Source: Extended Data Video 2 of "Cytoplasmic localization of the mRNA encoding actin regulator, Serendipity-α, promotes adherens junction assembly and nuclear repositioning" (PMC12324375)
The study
The authors examine Sry-α, an F-actin-binding protein, in Drosophila embryos during cellularization, when plasma membrane furrows invaginate around about 6000 nuclei anchored near the embryo surface. They use live and fixed imaging of normal and perturbed embryos.

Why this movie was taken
It is the knockdown half of a pair; the other movie shows a buffer-injected control. A Histone-GFP; Gap43-mCherry embryo was injected with double-stranded RNA against sry-α (opening card: sry-α RNAi). Single-plane confocal cross-section at the embryo equator, ventral side, one image per minute. Magenta: nuclei (Histone-GFP). Orange line: vitelline membrane, a shell around the embryo, marking the embryo surface; apical is towards this line, basal away from it. Furrow membranes are not displayed. One panel; the clock is in minutes, 1 min is the start of cellularization, and the last frame reads 59 min. Scale bar 10 µm. White asterisks are added by the authors.

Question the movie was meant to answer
How do nuclei behave relative to the embryo surface over the course of cellularization when sry-α is knocked down?

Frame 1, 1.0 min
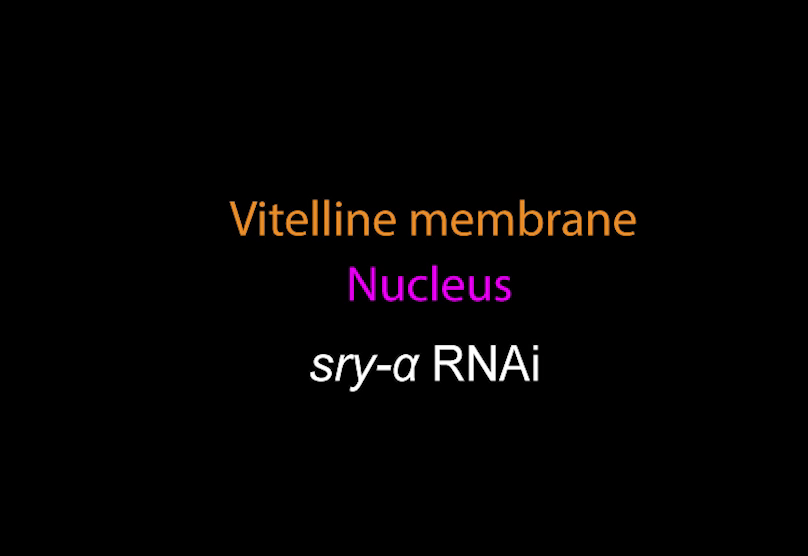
The system is the Drosophila embryo as it turns from a syncytium into an epithelium. After thirteen rounds of nuclear division without cytokinesis, about 6000 nuclei lie in one layer under the plasma membrane, which is pressed against the vitelline membrane. In cellularization, furrows grow inward between neighbouring nuclei over roughly an hour and enclose each one in a tall columnar cell. In other work, Sry-α is made by the embryo itself at this stage, binds F-actin and raises actin levels at the furrow tips; without it, some furrows regress and leave multinucleate cells (PMC3820746). Microtubules from the apical centrosomes also cap each nucleus like an inverted basket as it elongates.

Nuclei do not normally stay at their starting depth. Live wild-type embryos show a uniform basal movement of about 5 to 8 µm during this stage, along with elongation (PMC1794437), and the buffer-injected control of this pair shows the same kind of shared descent. The experiment removes Sry-α with injected double-stranded RNA and asks whether that repositioning still happens. Histone-GFP reports chromatin, so a widening gap from the vitelline membrane is the expected movement, and nuclei that stay near the surface or return to it would be the defect. With furrows not displayed, any link to furrow failure will have to be inferred.

This frame is only the title card naming the knockdown; no embryo is visible.

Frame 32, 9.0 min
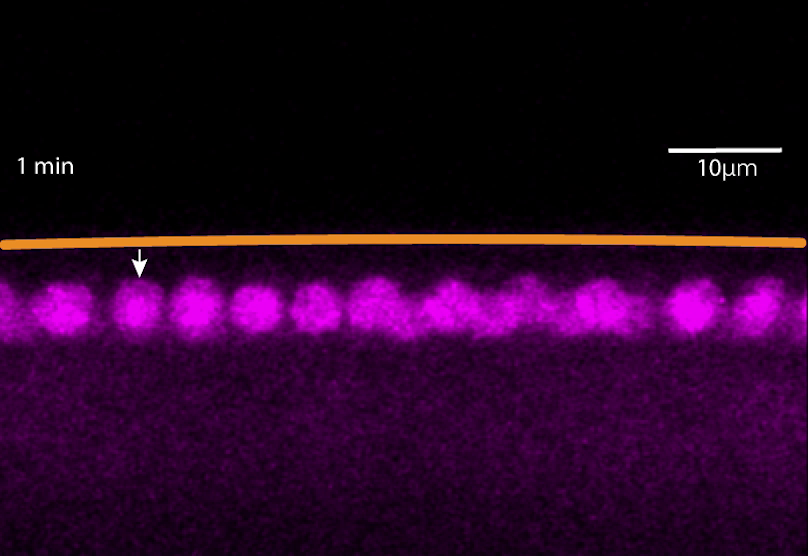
Cellularization is just starting (the frame's own clock reads 1 min), and the knockdown embryo holds its nuclei in one shallow layer. The nuclei are nearly round, about 4–5 µm across, as expected soon after the thirteenth division and before they elongate. Their apical sides lie roughly 3 µm below the vitelline membrane, the gap the authors' arrow marks, and this is the baseline for judging how they reposition. The control begins with its nuclei about 5 µm down and already slightly taller, so changes in depth are a fairer comparison than absolute depth. Toward the middle of the row several nuclei overlap and sit at slightly uneven depths; this is probably neighbours partly caught in the optical section, so it is not yet evidence of a defect.

An even layer fits Sry-α being made by the embryo mainly around this stage: the earlier placement of nuclei at the cortex relied on maternal cytoskeletal machinery, and furrows have barely begun to depend on Sry-α. The faint Histone-GFP below the nuclei is probably the unincorporated maternal histone store plus yolk autofluorescence, as no nuclei are distinct there.

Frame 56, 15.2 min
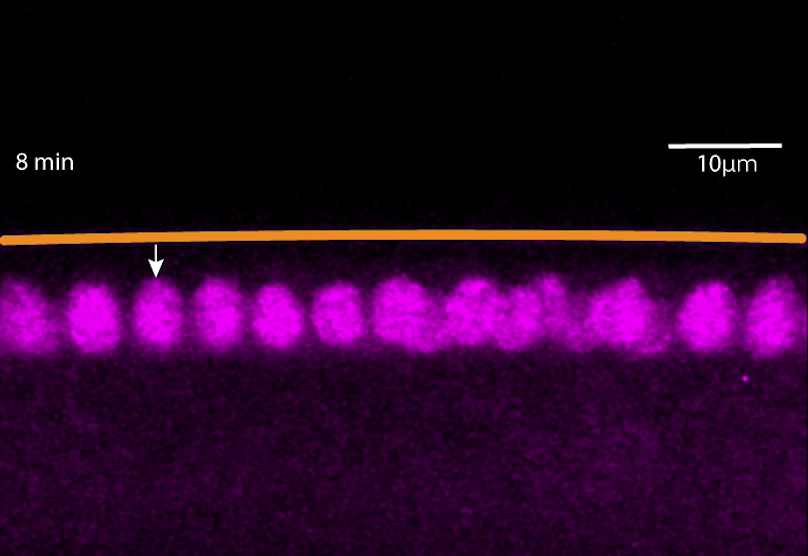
Over the first 7 min of cellularization (clock now 8 min), the knockdown nuclei begin to elongate within one row. They grow from about 5 µm to a little over 6 µm tall, gradually and across the row, while their width changes little, so they are probably gaining volume as well as changing shape. Their apical sides remain about 3 µm below the vitelline membrane, with at most a few tenths of a micron of change, so most of the added length extends basally. The control nuclei lengthen in the same way over these minutes.

In other work, this elongation needs the microtubule basket and the nuclear envelope protein Kugelkern. Its start here suggests that machinery is working without normal Sry-α levels. Early furrows are short, so any weakness in them may not yet matter for nuclear position.

Histone-GFP stays about as bright in the nuclei while they enlarge and fades beneath them, consistent with continuing import of the maternal histone store. The crowded nuclei mid-row still overlap at about the same depth, supporting the earlier reading of optical overlap.

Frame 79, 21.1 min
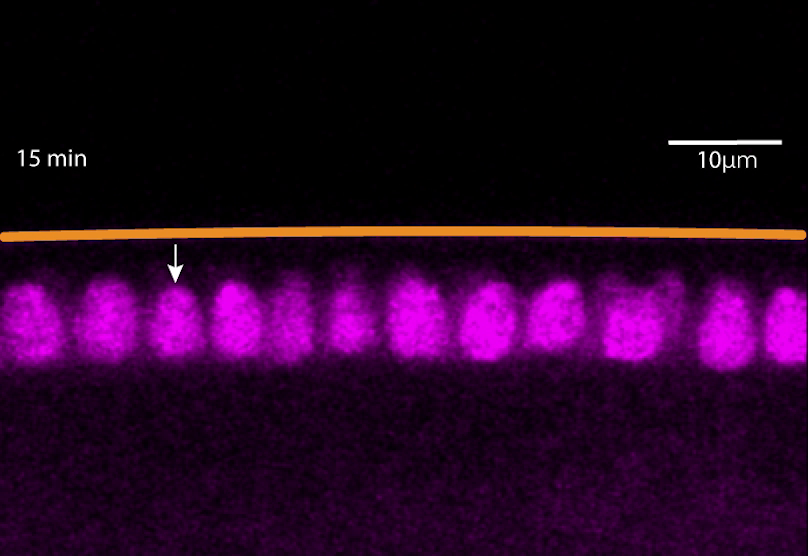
The knockdown nuclei keep elongating through early cellularization, reaching roughly 7 µm by clock 15 min, and remain in one layer. Several now taper apically, with a broader basal end, as could happen if the microtubule basket grips them most tightly near the centrosomes; the microtubules are not labelled here.

Growth is still mainly basal, but the gap to the vitelline membrane has also widened slightly, from about 3 to 3.5 µm, gradually rather than at one moment. The control nuclei move down by about 1 µm over the same first 15 min, so this small shift is ordinary early repositioning and not a weakened hold. Between 13 and 15 min the row also rearranges: the crowded mid-row nuclei separate and two neighbours dim, probably as nuclei shift through the optical section, which supports the earlier reading of overlap. One nucleus near the end of the row sits a little deeper, with faint chromatin from neighbours on either side reaching above it; overlap in depth could produce this too.

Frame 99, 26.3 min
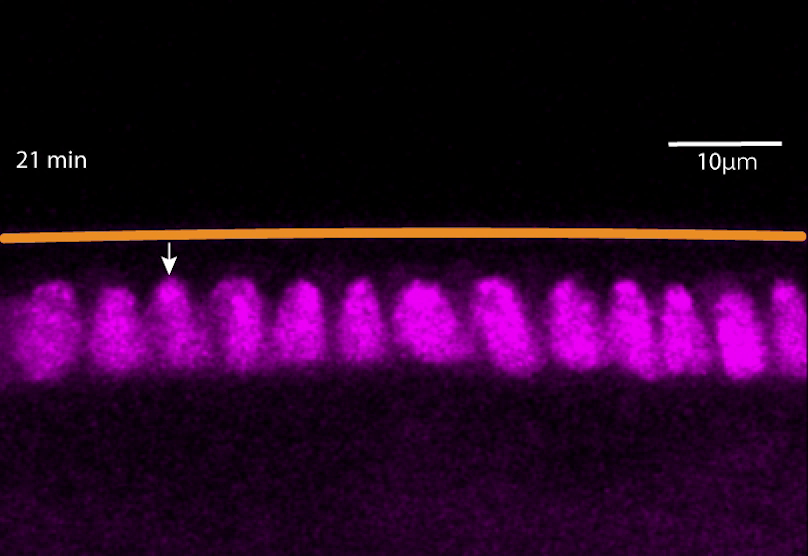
The knockdown nuclei pass from ovoid to columnar by clock 21 min, reaching roughly 8 to 8.5 µm tall, in a single row. Many become narrower as they lengthen, so reshaping now contributes as well as any growth. Their apical sides remain about 3.5 µm below the vitelline membrane while their basal ends advance. Elongation therefore seems not to need normal Sry-α levels, and the control nuclei lengthen on a similar schedule with little apical movement in these minutes.

The apparently deep nucleus was part of an overlap. From 17 to 21 min, its cluster resolves into two tapered neighbours with apical tips level with the row.

Several nuclei, mainly in one half of the row, now lean the same way, by roughly 10 to 15° on average. The control nuclei at this time look close to upright, so the lean may be an early effect of the knockdown, perhaps through poorly braced cells or local tissue strain; with one embryo of each it stays tentative. Some narrow tips are brighter in Histone-GFP, possibly the compact centromeric heterochromatin known to lie apically at this stage.

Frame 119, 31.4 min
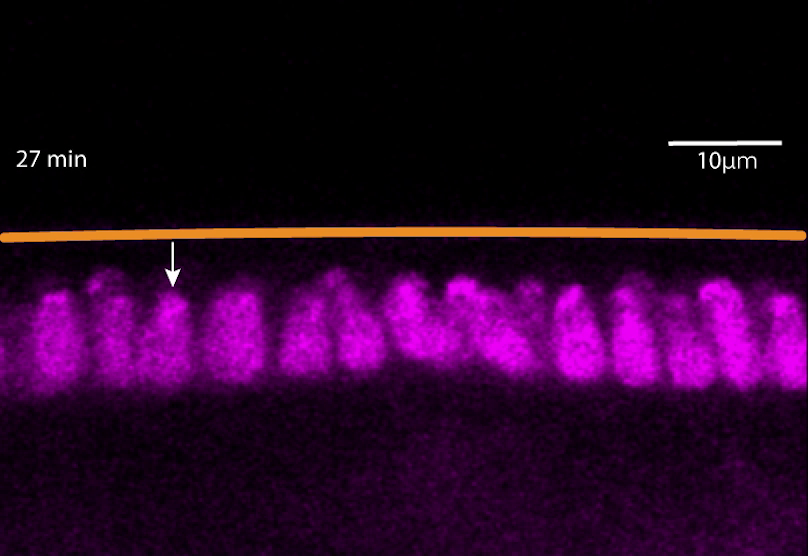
The knockdown row becomes less even between clock 24 and 27 min, mainly because its nuclei tilt and overlap while they go on lengthening. The mid-row nuclei now lean by about 20 to 25°, more than earlier, whereas control nuclei stay close to upright. Basal ends advance by about 0.6 to 0.9 µm across the row, but most tips move down by only 0.2 to 0.3 µm. The arrowed nucleus is a local exception: its tip goes from about 3.7 to 4.8 µm below the vitelline membrane and its basal end drops by a similar amount, so it shifts basally by about 1 µm.

Beside it, and again mid-row, narrow chromatin caps appear at about 3 µm, shallower than their neighbours. They may be tilted nuclei entering the section or nuclei bending toward the surface; the plane cannot separate these.

Basal movement is the normal direction, so the arrowed nucleus is not evidence of a lost anchor. The growing lean is the clearer difference from the control, and could follow from weak actin support between nuclei or from crowding. Near the other end, one nucleus dims apically as its neighbour's tip bends over it. Its basal end stays level with the row, so it has probably tilted out of the section.

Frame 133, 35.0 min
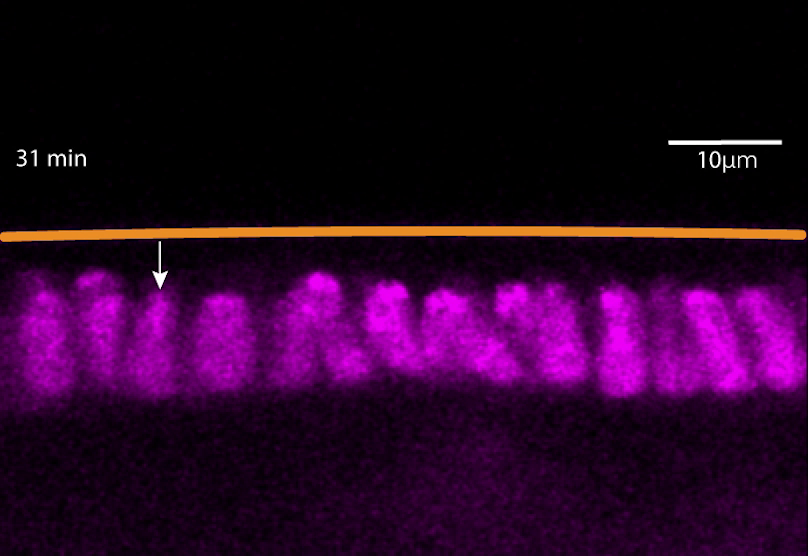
The knockdown nuclei mainly lengthen and lean between clock 27 and 31 min. Basal ends advance by about 0.5 to 0.8 µm across the row, while apical tips deepen by no more than about 0.3 µm on average, and most lie 4 to 5 µm below the vitelline membrane. The arrowed nucleus shows this well: its tip holds near 4.7 µm while its basal end advances by about 1 µm, so it reaches roughly 9.5 µm. Control nuclei also hardly change apical depth in these minutes, so there is no sign yet that the knockdown row moves differently in depth.

The narrow caps beside the arrowed nucleus and mid-row brighten and stay near 3 µm, above their neighbours. The nuclei around the mid-row cap lean strongly, and bodies and tips overlap, so tilting probably contributes to the uneven outline. The whole row slides sideways by 1 to 1.5 µm and more nuclei lean, suggesting tissue movement or poor lateral support tips them. The arrowed nucleus narrows and dims apically, probably by tilting partly out of the section.

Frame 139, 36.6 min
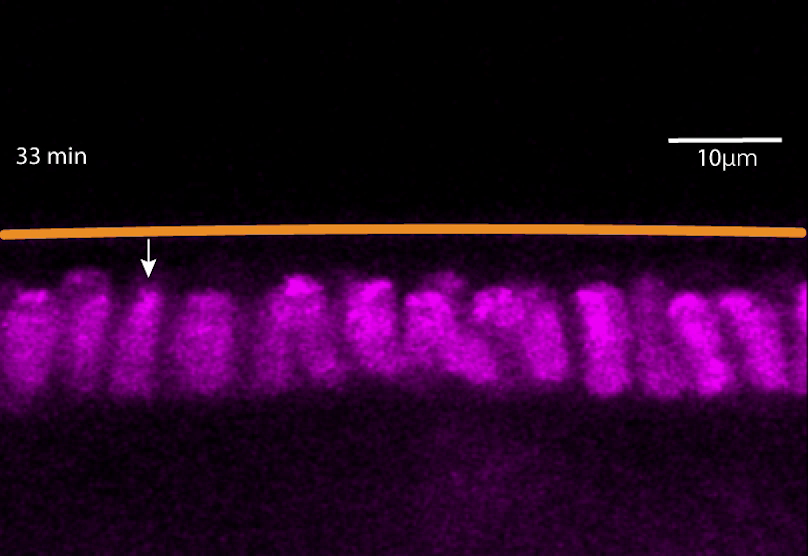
Over these 2 min (clock 31 to 33 min), the knockdown nuclei hold their depth. Most apical tips remain about 4 to 5 µm below the vitelline membrane and the basal ends hardly move. Control nuclei also hold their depth from about 25 to 37 min, so a standstill here is ordinary and says nothing about a rescued or failing anchor. In other work, furrow growth changes from slow to fast at around 30 min (PMC4958320); the nuclei of neither embryo have yet begun a clear descent.

The main change is sideways: the row slides by roughly 1 to 2 µm, faster than before, and another nucleus enters at the trailing edge. The nuclei probably move with the surrounding cortex and cytoplasm as a sheet, since they largely keep their order and depth. Their lean persists, toward one side in most of the row and the opposite way near the arrow. The arrowed nucleus brightens at its tip without sinking, supporting the earlier reading that it had tilted partly out of the section. Mid-row, a faint tip appears beside a brighter nucleus, while chromatin thins beneath a neighbouring tip. Both are probably overlapping nuclei passing through the section.

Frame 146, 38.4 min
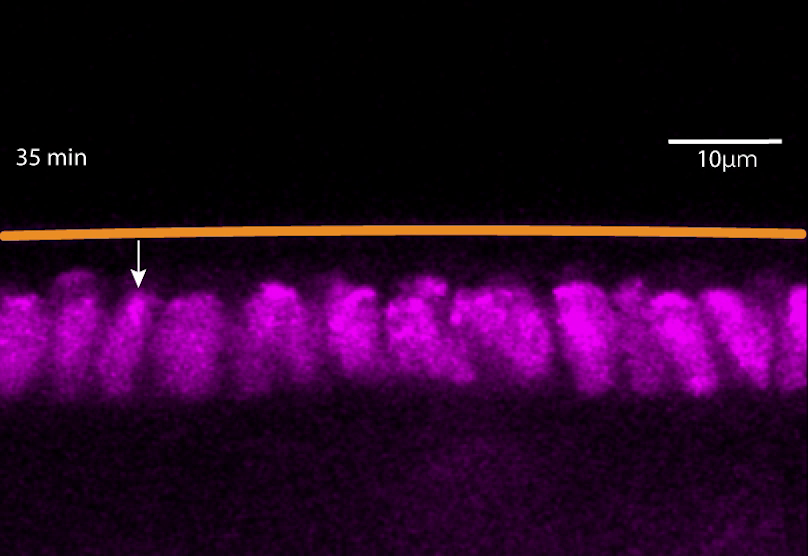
The knockdown nuclei hold their apical depth between clock 33 and 35 min but lean further, and their basal ends move slightly toward the surface. Most apical tips stay about 4 to 5 µm below the vitelline membrane, while the basal ends rise by about 0.2 to 0.6 µm. A leaning nucleus spans less depth than an upright one of the same length, so tilting probably accounts for this. The arrowed tip changes by no more than a few tenths of a micron. Control nuclei also keep their apical depth, but they stay nearly upright and their basal ends do not rise.

The sideways slide continues and becomes uneven. Mid-row and far-side tips move about 2 µm while their basal ends move closer to 1 µm, so those nuclei lean more. Near the arrow, the nuclei lean the opposite way. The cortex and deeper cytoplasm may be moving at different rates, or crowded nuclei may be tilting to pack. The loss of upright alignment is probably part of the knockdown effect, since weak furrow actin could let neighbours tip, but the forces are not visible.

Mid-row, the faint tip brightens and chromatin fills in beneath its neighbour, supporting passage through the section.

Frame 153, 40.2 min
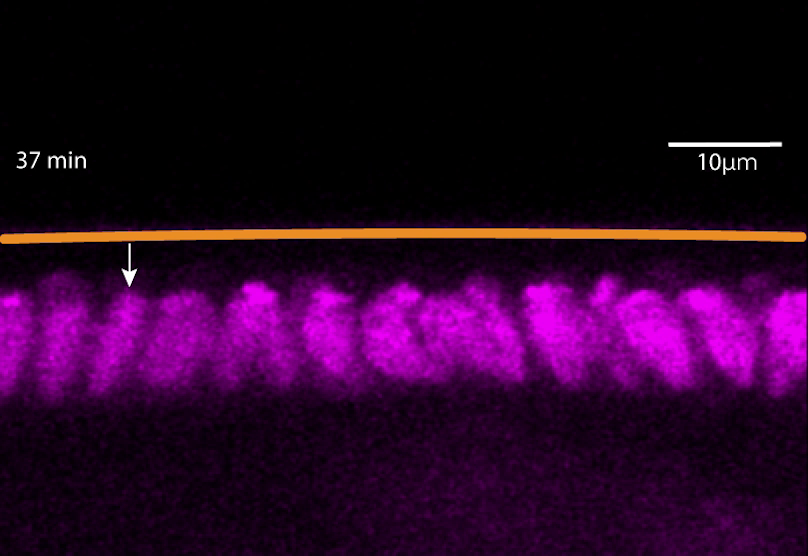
The knockdown nuclei reach their greatest lean between clock 35 and 37 min without changing apical depth. On the far side they tilt by about 25 to 30°, and near the arrow by about 15° the other way, while control nuclei stand close to upright. Most tips, including the arrowed one, remain about 4 to 5 µm below the vitelline membrane. Basal ends rise again in parts of the row and now lie about 0.6 to 1 µm shallower than at 33 min, about what tilting columns of this length would produce, so the nuclei need not have shortened.

The layer slides only slightly in the first minute, then faster in the second. Mid-row tips move roughly 2 µm in that minute while the arrowed nucleus moves under 1 µm, so nuclei between them pack closer and the opposed leans persist. That unevenness probably reflects cortical or cytoplasmic flow acting on crowded nuclei whose sides are weakly braced. A bright apical cap mid-row stands apart at 36 min and joins the nucleus below by 37 min; it was probably an overlapping neighbour or compact apical heterochromatin shifting through the section. The arrowed tip dims again without sinking, which also suggests tilting.

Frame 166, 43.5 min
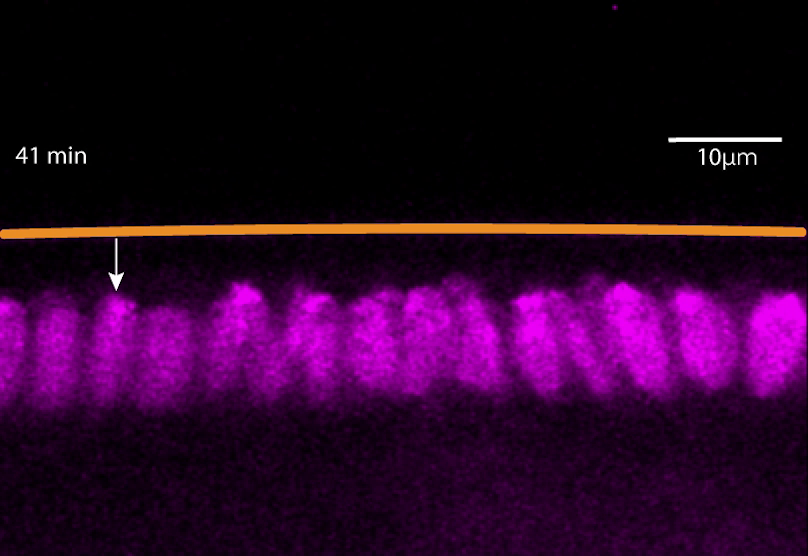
The knockdown nuclei begin a shared basal movement between clock 37 and 41 min as they straighten. Most apical tips deepen by roughly 0.5 to 1 µm, to about 5 µm below the vitelline membrane. The nucleus just mid-row of the arrowed one drops further, to about 6.5 µm. Basal ends advance by about 1 to 1.5 µm; much of this recovers the depth lost while the nuclei were tilted, and the rest reflects real descent. Straightening alone would raise the tips, so it cannot explain why they also go down.

Control nuclei start to descend in the same minutes and by a similar amount, about 1 µm. The movement is therefore the normal basal repositioning of cellularization, seen in wild-type embryos too (PMC1794437), and not a weakening of support. It follows the reported change from slow to fast furrow growth at around 30 min (PMC4958320), and may depend on it. So far the knockdown nuclei keep pace.

The sideways slide slows to about 0.3 µm per minute and becomes nearly uniform, and the arrowed nucleus straightens, so the opposed leans ease. Mid-row nuclei separate, and a narrow nucleus emerges beneath the former bright cap, supporting an overlapping neighbour.

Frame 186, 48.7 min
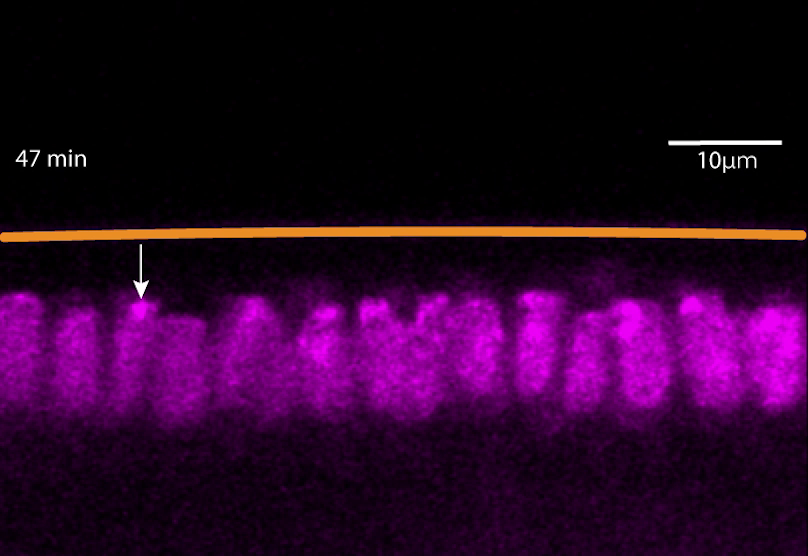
The knockdown nuclei now fall behind in their basal movement. Between clock 41 and 47 min most apical tips descend by only about 0.2 to 0.5 µm, to roughly 5.5 µm below the vitelline membrane, and almost nothing changes before 44 min. Control nuclei descend by about 2 µm in the same minutes. The nucleus just mid-row of the arrowed one is the deepest tip, near 7 µm. The first clear defect in depth is thus too little descent, not too much.

Basal ends advance by about 0.7 to 1.4 µm, more than the tips, so the nuclei mainly gain vertical height as they lengthen and the far-side nuclei straighten. Elongation continues while relocation lags, which suggests that the two can be separated and that only relocation depends strongly on Sry-α. Furrow-tip actin is known to be weak without it (PMC3820746), so slow or unstable furrows might carry nuclei down poorly, but furrows are not shown.

The arrowed end slides roughly 2 µm while far-side tips hardly move, so nuclei crowd mid-row. There, two tips converge above a merged basal mass, probably optical overlap; without furrows, a shared multinucleate cell cannot be judged.

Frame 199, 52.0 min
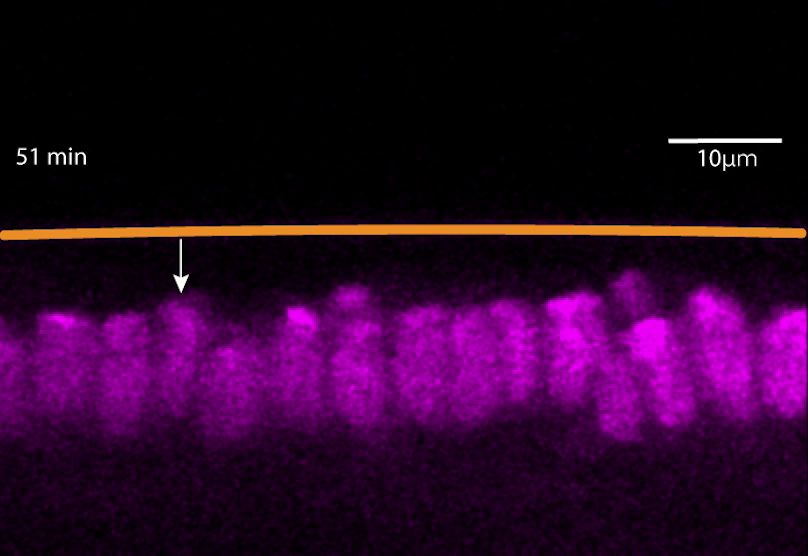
The knockdown nuclei stop behaving as an even layer between clock 47 and 51 min, with most of the change after 49 min. The nucleus just mid-row of the arrowed one descends with increasing speed: its apical end goes from about 7 to 9 µm below the vitelline membrane, and its basal end drops by about 1 µm. Some apparent shortening probably reflects tilt, but both ends go down. On the far side, two adjacent nuclei also shift basally by about 2 µm or more. Above them chromatin at only 3 to 4 µm sharpens, and another shallow cap forms mid-row at about 4 to 5 µm. These may be nuclei rising toward the surface or shallow neighbours entering the section.

The control nuclei descend together in these minutes, to about 11 µm, with no chromatin left at such shallow depths. The descending knockdown nuclei are thus doing what nuclei normally do; the arrowed nucleus, still near 5.5 µm, and the shallow caps are the ones out of place. Poor coordination between neighbours could follow from uneven furrow support, and crowding could add to it, since sideways sliding speeds up again.

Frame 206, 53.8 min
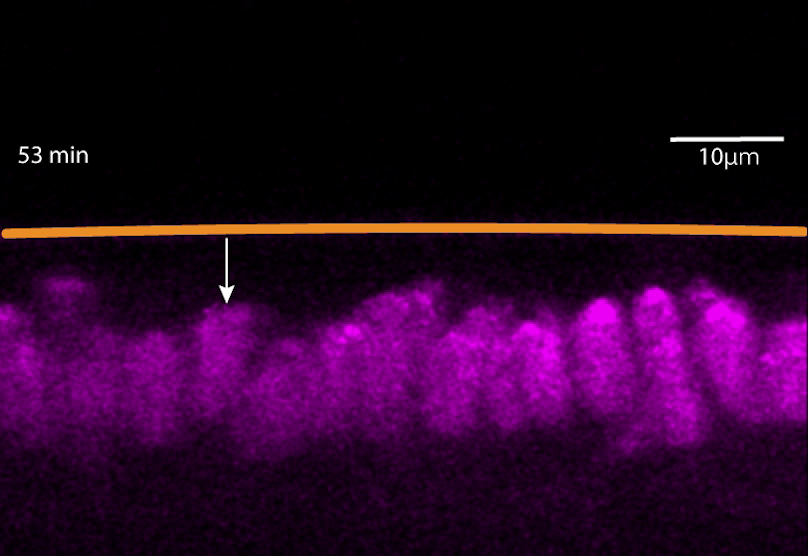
The knockdown nuclei separate further in depth between clock 51 and 53 min, some moving basally while one appears high above the row. Several nuclei at the trailing edge and mid-row descend about 2 µm apically, to roughly 8.5 to 9 µm below the vitelline membrane. Their basal ends drop only about 1 µm, so they are displaced but also appear shorter, probably from tilt. The arrowed nucleus, steady until 52 min, then moves about 1 µm, to about 6.5 µm. Its deep neighbour's basal end drops by about 1.5 µm.

Near the trailing edge, a chromatin cap appears over two descending nuclei: faint at 52 min and distinct by 53 min, at about 3.5 µm. A nucleus is reaching a very apical position here, although whether it rose or slid in from a neighbouring plane cannot be told. On the far side, a shallow tip at about 4 to 5 µm also brightens while the nucleus beneath it fades, probably leaving the section.

Control nuclei are all near or below 10 µm by now, so the nuclei that descend approach the normal course and the shallow ones depart from it. The arrowed end slides about 4 µm but the far side only about 2 µm, so crowding could squeeze unbraced nuclei in either direction.

